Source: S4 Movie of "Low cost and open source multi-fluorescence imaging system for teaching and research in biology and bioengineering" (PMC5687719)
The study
The authors build a cheap imaging box (470 nm blue LEDs, acrylic filters, Raspberry Pi colour camera), with DNA parts and Python code, and try it on plate-scale assays of bacteria.

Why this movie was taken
It is the example time lapse for the image analysis software. Liquid cultures of three E. coli TOP10 strains were mixed, diluted and plated on one LB agar plate. Each strain constitutively expresses one fluorescent protein from the J23101 promoter: sfGFP (emission peak 510 nm, green), CyOFP1 (589 nm) or mBeRFP (611 nm, the reddest). All are excited by the same blue light and seen through one fixed amber filter, in raw camera colour. Single panel, most of a petri dish seen from above. The printed clock runs from 24.0 to 57.8 h, about 10 min per frame; what its zero refers to and the temperature are not stated. Scale bar 1 cm.

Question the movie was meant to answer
When and where does fluorescence become detectable on the plate, how do its size, brightness and colour change over time, and how do the strains compare?

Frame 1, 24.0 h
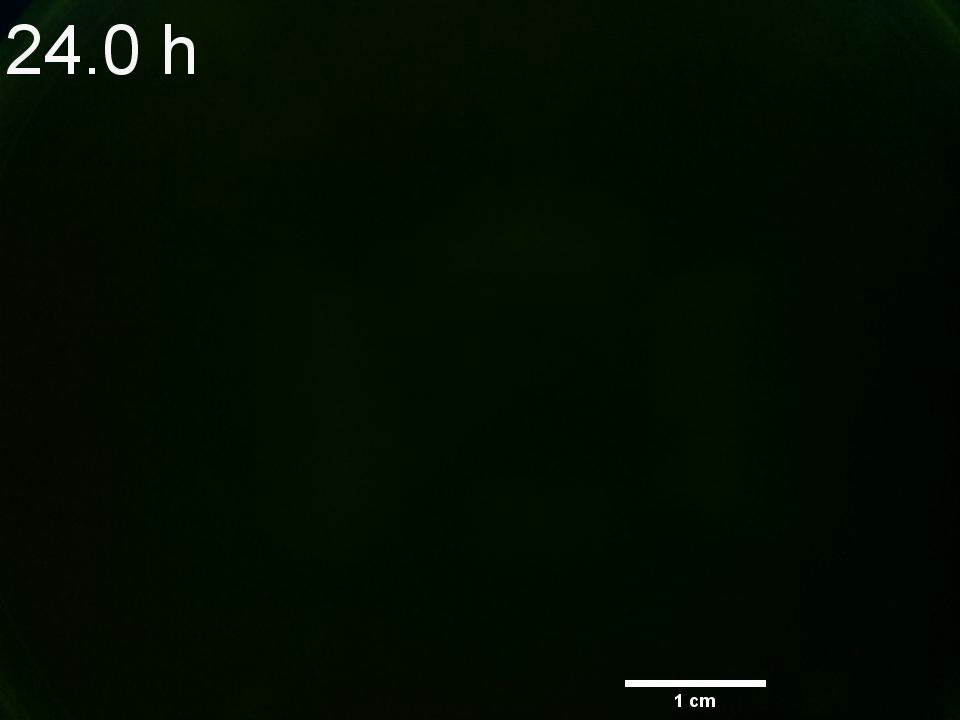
Three strains of E. coli TOP10 share this LB plate, each making sfGFP, CyOFP1 or mBeRFP from the same constitutive promoter, J23101. After dilution, most colonies should descend from a single plated cell, so each colony should carry one protein and its emission should identify the strain. Because the promoter needs no inducer, a colony's signal should mostly report how many cells have accumulated and how much mature protein each holds. Growth dilutes the protein, and each chromophore must mature, a step that needs oxygen. In isolated E. coli colonies on hard agar, a thin rim pushes the edge outward at a steady rate set more by mechanics than by food, while interior growth adds height until nutrients and oxygen run short (PMC6411370, PMC12106844). Crowded neighbours, however, share one nutrient pool. The movie can therefore test when each colony crosses detection, how it grows and brightens, and whether the strains differ. Onset will also depend on how well one blue light and one amber filter suit each protein.

At 24.0 h no colony is detectable, even in the close-up. The faint, broad haze has no colony-sized spots and is probably agar or medium autofluorescence plus stray excitation light. The plated cells are probably present, either in lag or as microcolonies too small or dim to register. Since the clock's zero is unknown, this darkness cannot be read as a 24 h growth delay.

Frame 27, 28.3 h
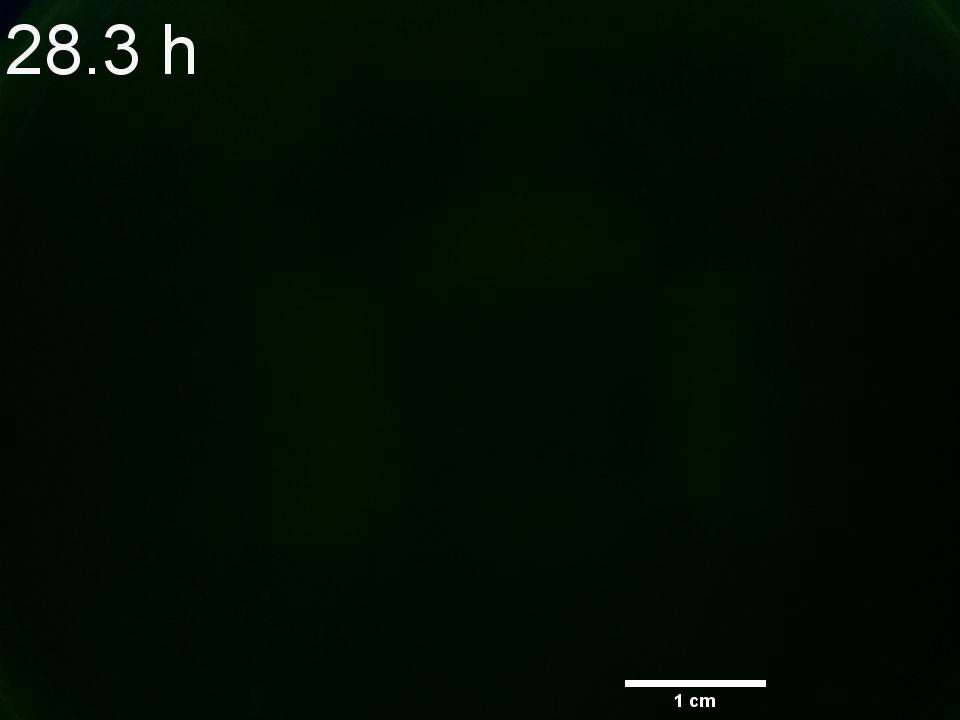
The earliest colonies are only now reaching the edge of detection. No colony stands out by eye at 28.3 h, but averaging the last hour shows roughly twenty fixed points sitting barely above the haze, more than at the start. Their signal is far too weak to carry a hue, so they cannot be assigned to sfGFP, CyOFP1 or mBeRFP. The haze itself only shifts back and forth in tint and brightness, so it is not evidence of sfGFP building up.

These 4.3 h of near darkness do not mean the cells are idle. E. coli in rich medium at 37 °C can double about every 20 to 30 minutes, which would allow roughly 9 to 13 doublings here; near room temperature it would manage only a few. Points that creep up from nothing fit founders already multiplying as microcolonies whose total mature protein has been too little to see. Most sites are still dark, so other founders may be in lag, growing slowly in the cold, or simply a few doublings behind. The movie cannot yet separate these options, and it gives no strain a lead.

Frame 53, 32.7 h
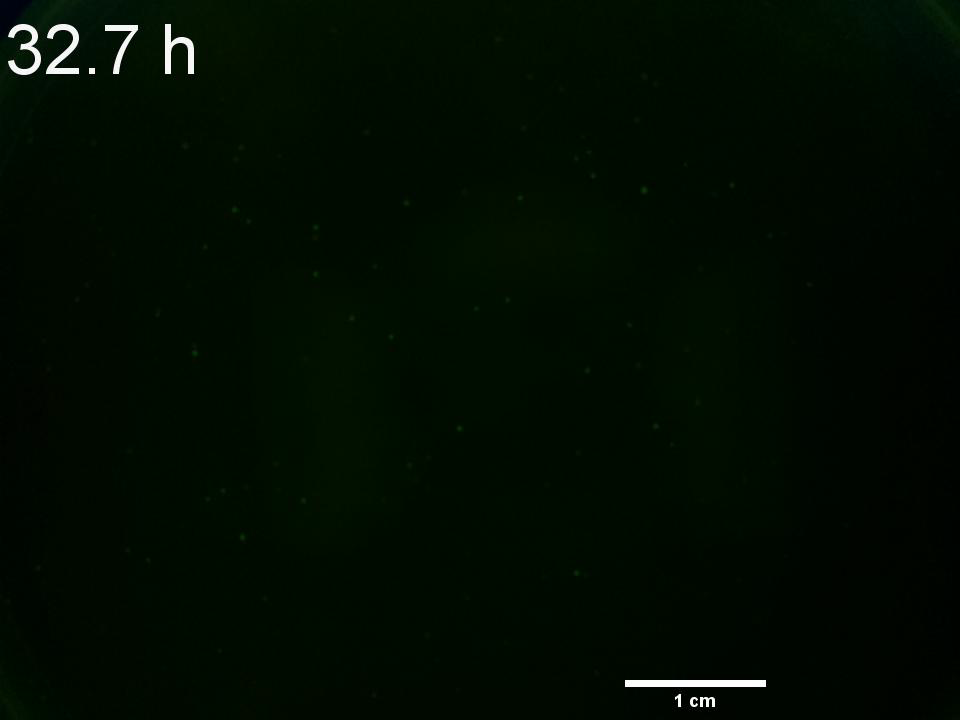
The bacteria have now built colonies with enough mature fluorescent protein to register. The first faint spots firm up from about 29 h, roughly a third of the colonies are above background by 30 h, well over half by 31.2 h and about four fifths, more than a hundred, by 32.7 h. They stay put and brighten steadily, as expected of colonies growing where single cells landed.

Even a tiny visible colony probably holds many thousands of cells, more doublings than would fit since the first points appeared. Prolonged lag until then is therefore unlikely, and the founders were probably already dividing below detection. No switch needs to have turned on: J23101 is constitutive, and cell number times protein per cell simply crossed the threshold.

The brightest early colonies lean toward the shortest-wavelength hue and are probably sfGFP, which matures with a half-time of about 11 minutes in growing E. coli (PMC12002091) and is well excited by 470 nm light. Most other spots are almost hueless and could be CyOFP1, mBeRFP or younger sfGFP colonies. An sfGFP lead would therefore mean earlier detection, not faster growth. The spots, about 0.35 mm wide, are too near the resolution limit to measure expansion.

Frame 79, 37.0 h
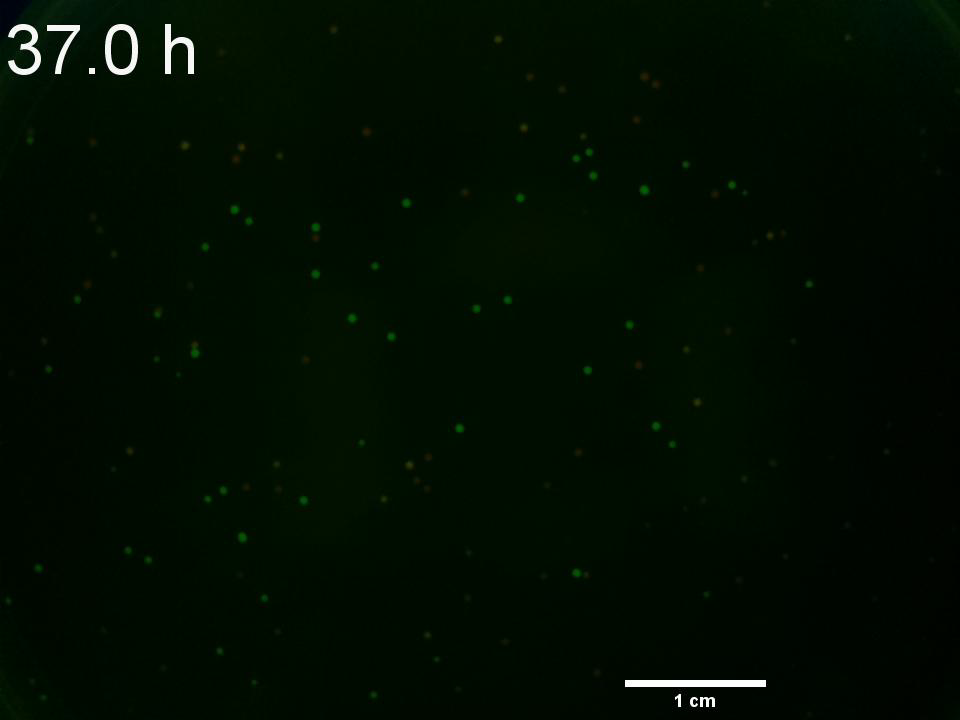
The colonies keep expanding and accumulating mature protein, and sfGFP is separating from the other two strains by emission. Founders that were faint, nearly hueless spots at 32.7 h become distinguishable from about 35 h. The strong short-wavelength colonies are almost certainly sfGFP. The dimmer, longer-wavelength ones are probably CyOFP1 and mBeRFP, but these two only begin to part, with the reddest probably mBeRFP and many still too weak to assign. Since each site stays put, the clearer hue probably reflects signal rising above background, not a switch in expression. Close neighbours of different hue remain distinct, as expected of separate clones.

Several of these longer-wavelength colonies were already detectable at 32.7 h. The sfGFP colonies typically appeared at about 30 h and the longer-wavelength ones roughly an hour later, so the lead in onset is modest; the clearer advantage is brightness. Better excitation, faster maturation or better filter transmission could explain that without faster growth. Small, dim sfGFP colonies also appear late, so onset varies within a strain, perhaps through founder lag or local conditions. Typical sfGFP colonies have widened from about 0.35 to 0.5 mm at half brightness and the widest reach roughly 0.6 mm, showing real expansion, although brightness and blur inflate apparent size and bias comparison between strains.

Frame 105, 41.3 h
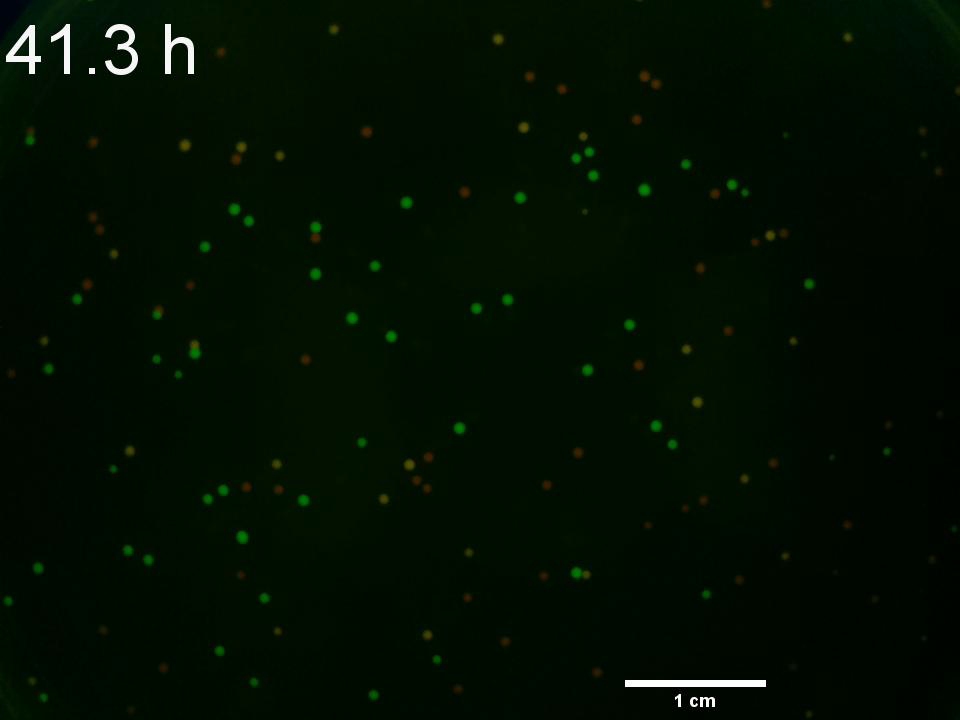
All three strains keep adding cells and mature protein, and the longer-wavelength colonies now resolve into two stable classes: brighter ones, probably CyOFP1, and dimmer, redder ones, probably mBeRFP. These classes sharpen gradually at fixed sites and are clear from about 39 h. Several faint, nearly hueless spots at 37.0 h have since become clear sfGFP, CyOFP1 or mBeRFP colonies, supporting rising signal rather than switched expression.

The dim strains are closing some of the contrast gap: recorded signal roughly doubles in sfGFP colonies but more than triples in CyOFP1-like and mBeRFP-like ones. All three also spread, by about 0.1 to 0.15 mm at half brightness, to typical widths near 0.6 mm. Continued growth could explain both changes, as could protein building up as division slows, or the camera compressing the brightest colonies. Slow maturation of mBeRFP is a weaker explanation, since its reported maturation time at 37 °C is about an hour (PMC3688735). That protein absorbs best at 446 nm, away from the 470 nm light, and its colonies approach sfGFP colonies in width, so their dimness probably reflects weaker detected signal per cell more than poor growth.

Some founders of different strains remain tiny, and a few faint late spots are only now becoming visible. Several lie toward the scale-bar side's outer plate margin, where weaker illumination could delay detection without delaying growth. Touching colonies keep separate hues, so the clones abut with little visible mixing.

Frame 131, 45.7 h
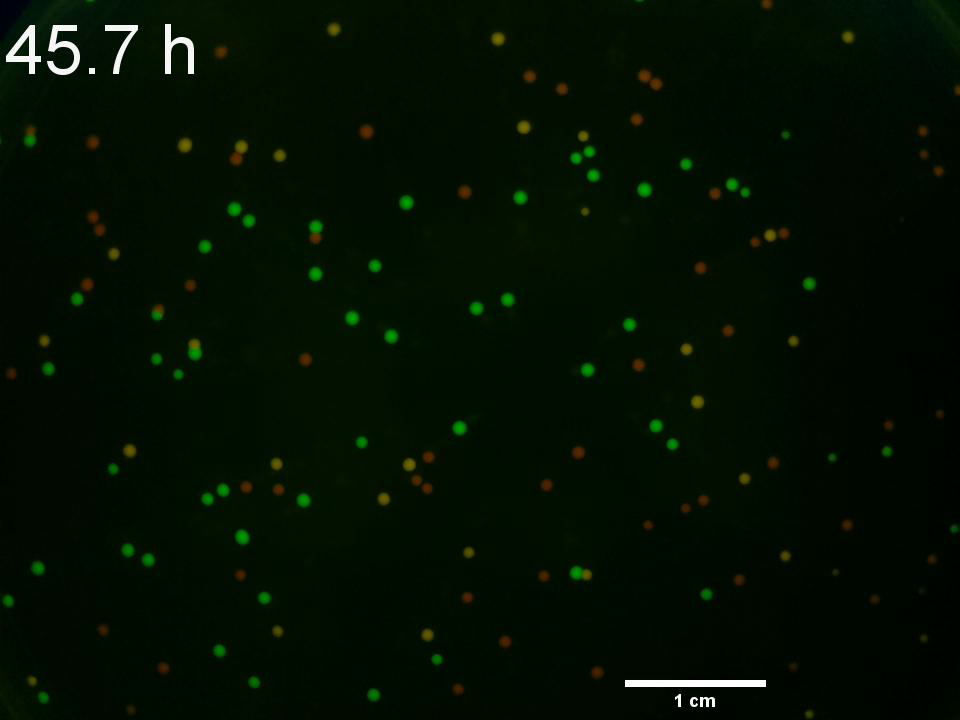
The colonies of all three strains both spread and brighten. Typical widths at half brightness rise from about 0.6 to 0.75 mm, a gain of 0.13 to 0.16 mm that enlarges each footprint by roughly half. Recorded signal at the colony centre rises about 1.4-fold in sfGFP, 1.5-fold in CyOFP1-like and 1.7-fold in mBeRFP-like colonies. The rims therefore still have enough food to keep dividing at much the same pace as in the previous interval. The brighter centres could come from thickening, from J23101 driving synthesis while interior division slows and dilutes stable protein less, or from delayed chromophore maturation. A top view cannot separate these.

Late starters are catching up in brightness. A tiny interior colony near a trio of sfGFP colonies becomes clearly CyOFP1-like, and a nearly hueless spot near the plate margin resolves as probable mBeRFP. Near that margin, a small sfGFP colony lagged another lying even farther out, so dim illumination alone does not explain late detection; founder lag or slower early growth probably contributes. One isolated spot near the margin first emerges at about 43 h, so onset spans about 15 h. Abutting clones still keep distinct hues.

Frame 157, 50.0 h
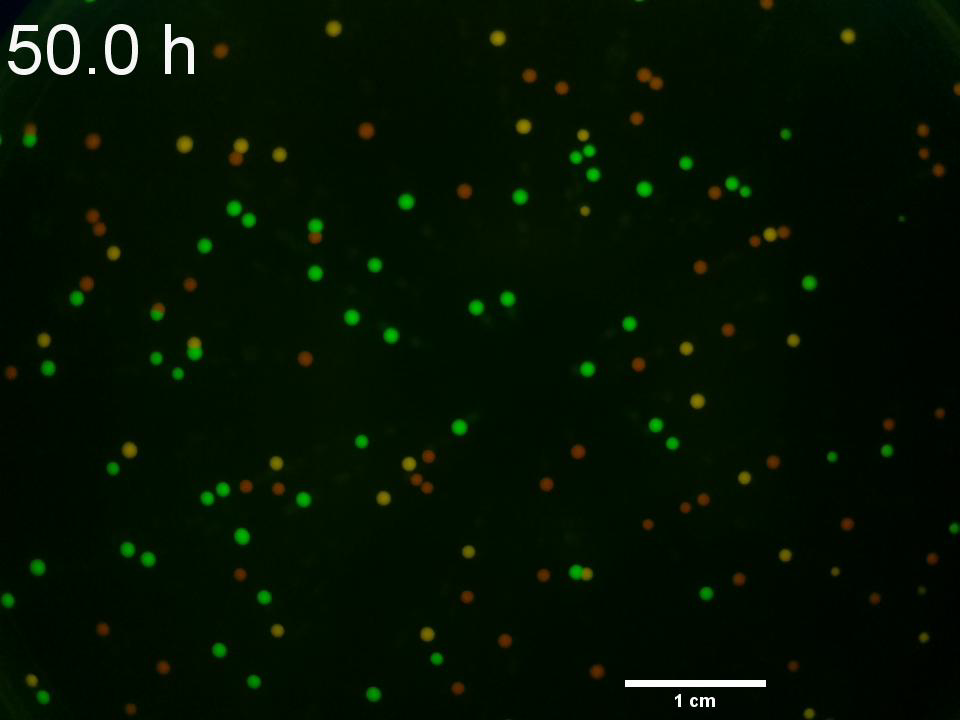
The established colonies of all three strains are still spreading as they accumulate mature protein. Typical widths at half brightness rise from about 0.75 to 0.85 or 0.9 mm, only a little slower than before, while recorded signal at the centres gains about 30%. Their footprints grow by roughly a quarter to nearly two fifths. Cells at the rims are therefore still dividing, and neither growth nor detectable protein had plateaued by 45.7 h. Because all three strains gain width alike, the spreading does not depend on which protein a colony carries.

The late founders are also informative. An isolated, almost hueless spot toward the plate margin has become a small but clear sfGFP colony, and small CyOFP1-like and mBeRFP-like colonies farther along the same margin have also gained signal. The brightest strain therefore includes the latest colony to resolve, so delay is not simply a property of the dimmer proteins. Founder lag, slow local growth or weaker edge illumination could contribute. One other spot on that margin remains too faint to assign confidently.

No convincing new colony joins them; the diffuse smudges near bright sfGFP colonies are probably optical ghosts. Recruitment has nearly ended, and touching clones remain distinct.

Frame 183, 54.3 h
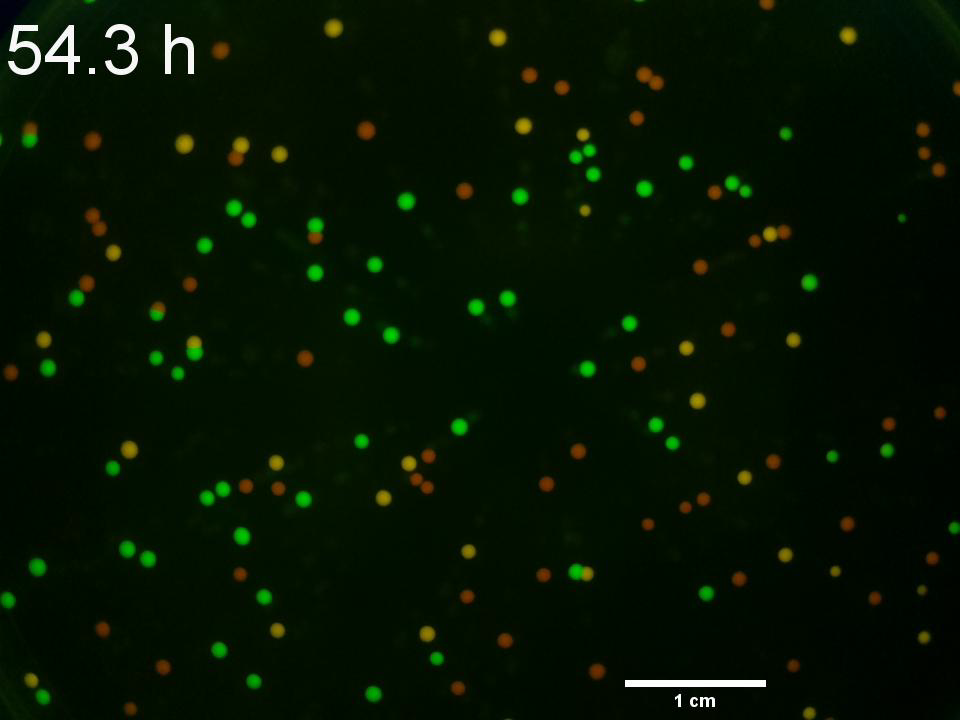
The colonies of all three strains are still gaining ground and mature protein, but both are slowing. Typical widths at half brightness rise by 0.08 to 0.10 mm, to about 0.9 to 0.97 mm, which is roughly two thirds to four fifths of the previous interval's gain. Signal at the centres rises about 13% in sfGFP and 20% in the other two strains, and the brightest sfGFP colonies may be near the camera's limit. Rim growth and signal are thus fading together, probably as colonies draw down nutrients they share. In growing E. coli sfGFP matures with a half-time of about 11 minutes (PMC12002091), so delayed maturation alone is unlikely to explain its continuing gain. Continued synthesis with less dilution, or thickening, is more probable, although oxygen-poor colony interiors could slow maturation.

The youngest colonies show the clearest relative gain. The spot near the plate margin that could not be assigned at 50.0 h now looks CyOFP1-like, and the tiny late sfGFP colony about doubles its signal and widens from roughly 0.4 to 0.55 mm, while staying much smaller than its older siblings. These founders probably started late rather than being unable to grow. No convincing new colony appears within the field, and touching clones keep their separate hues.

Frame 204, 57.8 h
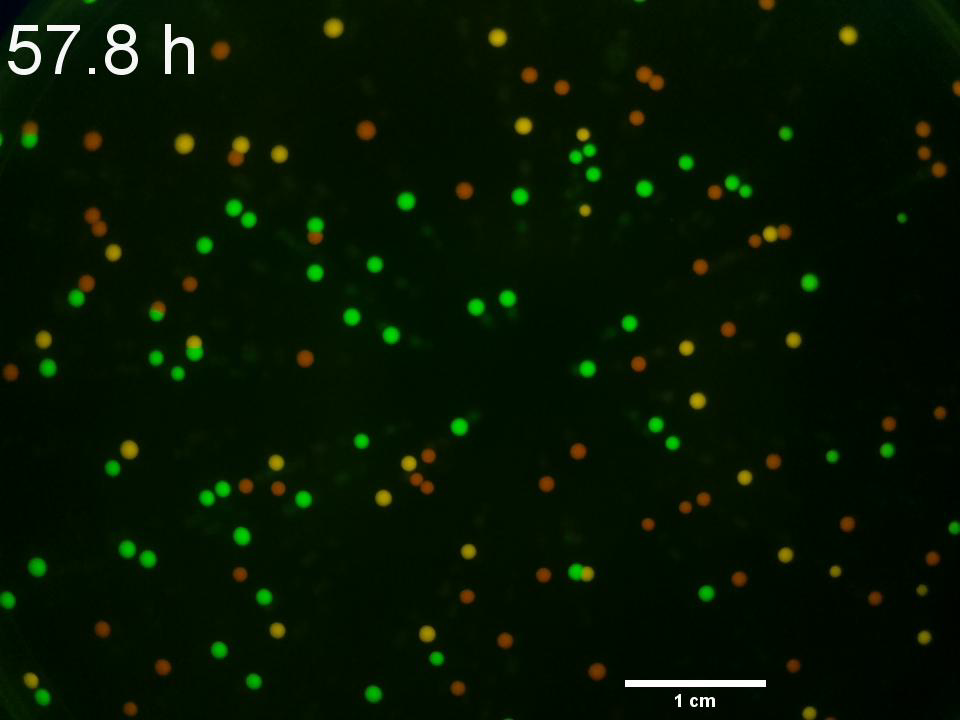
The three strains are slowing but have not reached a steady state. Over these 3.5 h colonies still widen by about 0.04 to 0.05 mm, and nearly every one brightens: typically about 5% in sfGFP, 11% in CyOFP1-like and 9% in mBeRFP-like colonies. Spreading now runs at roughly half its 41 to 46 h rate. Rim cells are probably dividing more slowly as shared nutrients run down, while stable fluorescent protein persists and is diluted less. The oldest sfGFP colonies converge on a common ceiling, so camera saturation probably hides part of their gain. The small late sfGFP colony near the plate margin gains about a quarter.

Typical colonies of each strain are now close to 1 mm wide at half brightness, and the largest about 1.1 to 1.2 mm, although blur and compressed brightness add some apparent width. Some CyOFP1-like and mBeRFP-like colonies are at least as wide as the largest sfGFP ones, so sfGFP's brightness again does not imply faster growth. Late founders remain small, no convincing new colony appears, and touching clones keep sharp boundaries in hue, as expected for separate lineages with fixed reporters.

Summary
Single cells of three E. coli strains founded separate colonies, each inheriting one constitutively made fluorescent protein. A colony's signal therefore reflects cell number, mature protein per cell and how well the optics detect that protein. Nothing was detectable at 24.0 h and only traces by 28.3 h, probably because dividing microcolonies were still below threshold. Spots firmed up from about 29 h, and about four fifths of roughly 135 colonies had appeared by 32.7 h. sfGFP separated by emission from about 35 h, and three classes were clear by 39 to 41 h: strong sfGFP, intermediate CyOFP1 and dim, reddest mBeRFP. Nearly all founders had crossed detection by 39 h; the last did so at about 43 h.

Colonies spread and brightened to the end. Typical width at half brightness went from about 0.6 mm at 41.3 h to 1.0 mm at 57.8 h, with the largest near 1.2 mm. Spreading slowed to about half its earlier rate and brightening slowed too, probably as nutrients ran down, but neither stopped. Touching clones kept distinct hues.

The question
The movie answers most of this. Fluorescence appears as scattered, fixed spots, from traces at about 28 h to more than a hundred at 32.7 h, with late colonies concentrated toward the scale-bar side's outer margin (typical onset about 34 to 37 h there, 30 to 31 h elsewhere). Size and brightness then rise with slowing gains (41.3, 50.0 and 57.8 h) and no full plateau. Hue becomes readable as signal exceeds background, then stays class-specific.

sfGFP is brightest and is detected about an hour before the others; CyOFP1 is intermediate and mBeRFP dimmest. Widths are nearly the same in all three, so no strain clearly grows faster. Strain identities are inferred from hue, but single-strain movies from the same study show the same three hue classes. Expression, maturation and optical detection cannot be separated. The clock's zero and the temperature are unknown, and other plates in the study showed spots by about 18 to 22 h on their own clocks, so 30 h is not a property of the strains.

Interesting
Crowding limits spreading. Away from the late margin, colonies detected before 33 h were equally wide at 41.3 h (about 0.63 mm) whether crowded or not, yet those with four or more neighbours within 5 mm ended near 0.99 mm and those with none or one near 1.08 mm. On sparser single-strain plates colonies kept spreading at a nearly constant rate to about 66 h and reached about 1.7 to 1.8 mm. Spreading of isolated colonies is thought to be limited by mechanics until nutrients are exhausted (PMC12106844), so the slowing here probably marks shared nutrients running down. The association is fairly secure, the cause less so. Varying plating density and nutrient level together would test it.

Colonies of all three strains toward the scale-bar side's margin have only about a quarter of interior signal, on average, at 41.3 h but roughly 75 to 90% by 57.8 h. They are also narrower at first, and then widen about as much as the others. Weak illumination alone should not do this, so a delayed start, from cooler or drier agar, now seems more likely. I am moderately sure, because few colonies lie there and camera compression exaggerates the catch-up; rotating the plate and mapping temperature and illumination would test it.

Centres of colonies brighten while their edges advance, suggesting thickening, continued synthesis with less dilution, or oxygen-limited maturation. The pattern is secure, but its cause is not. Height measurements, cell counts per colony, and blocking translation late with chloramphenicol would separate these.

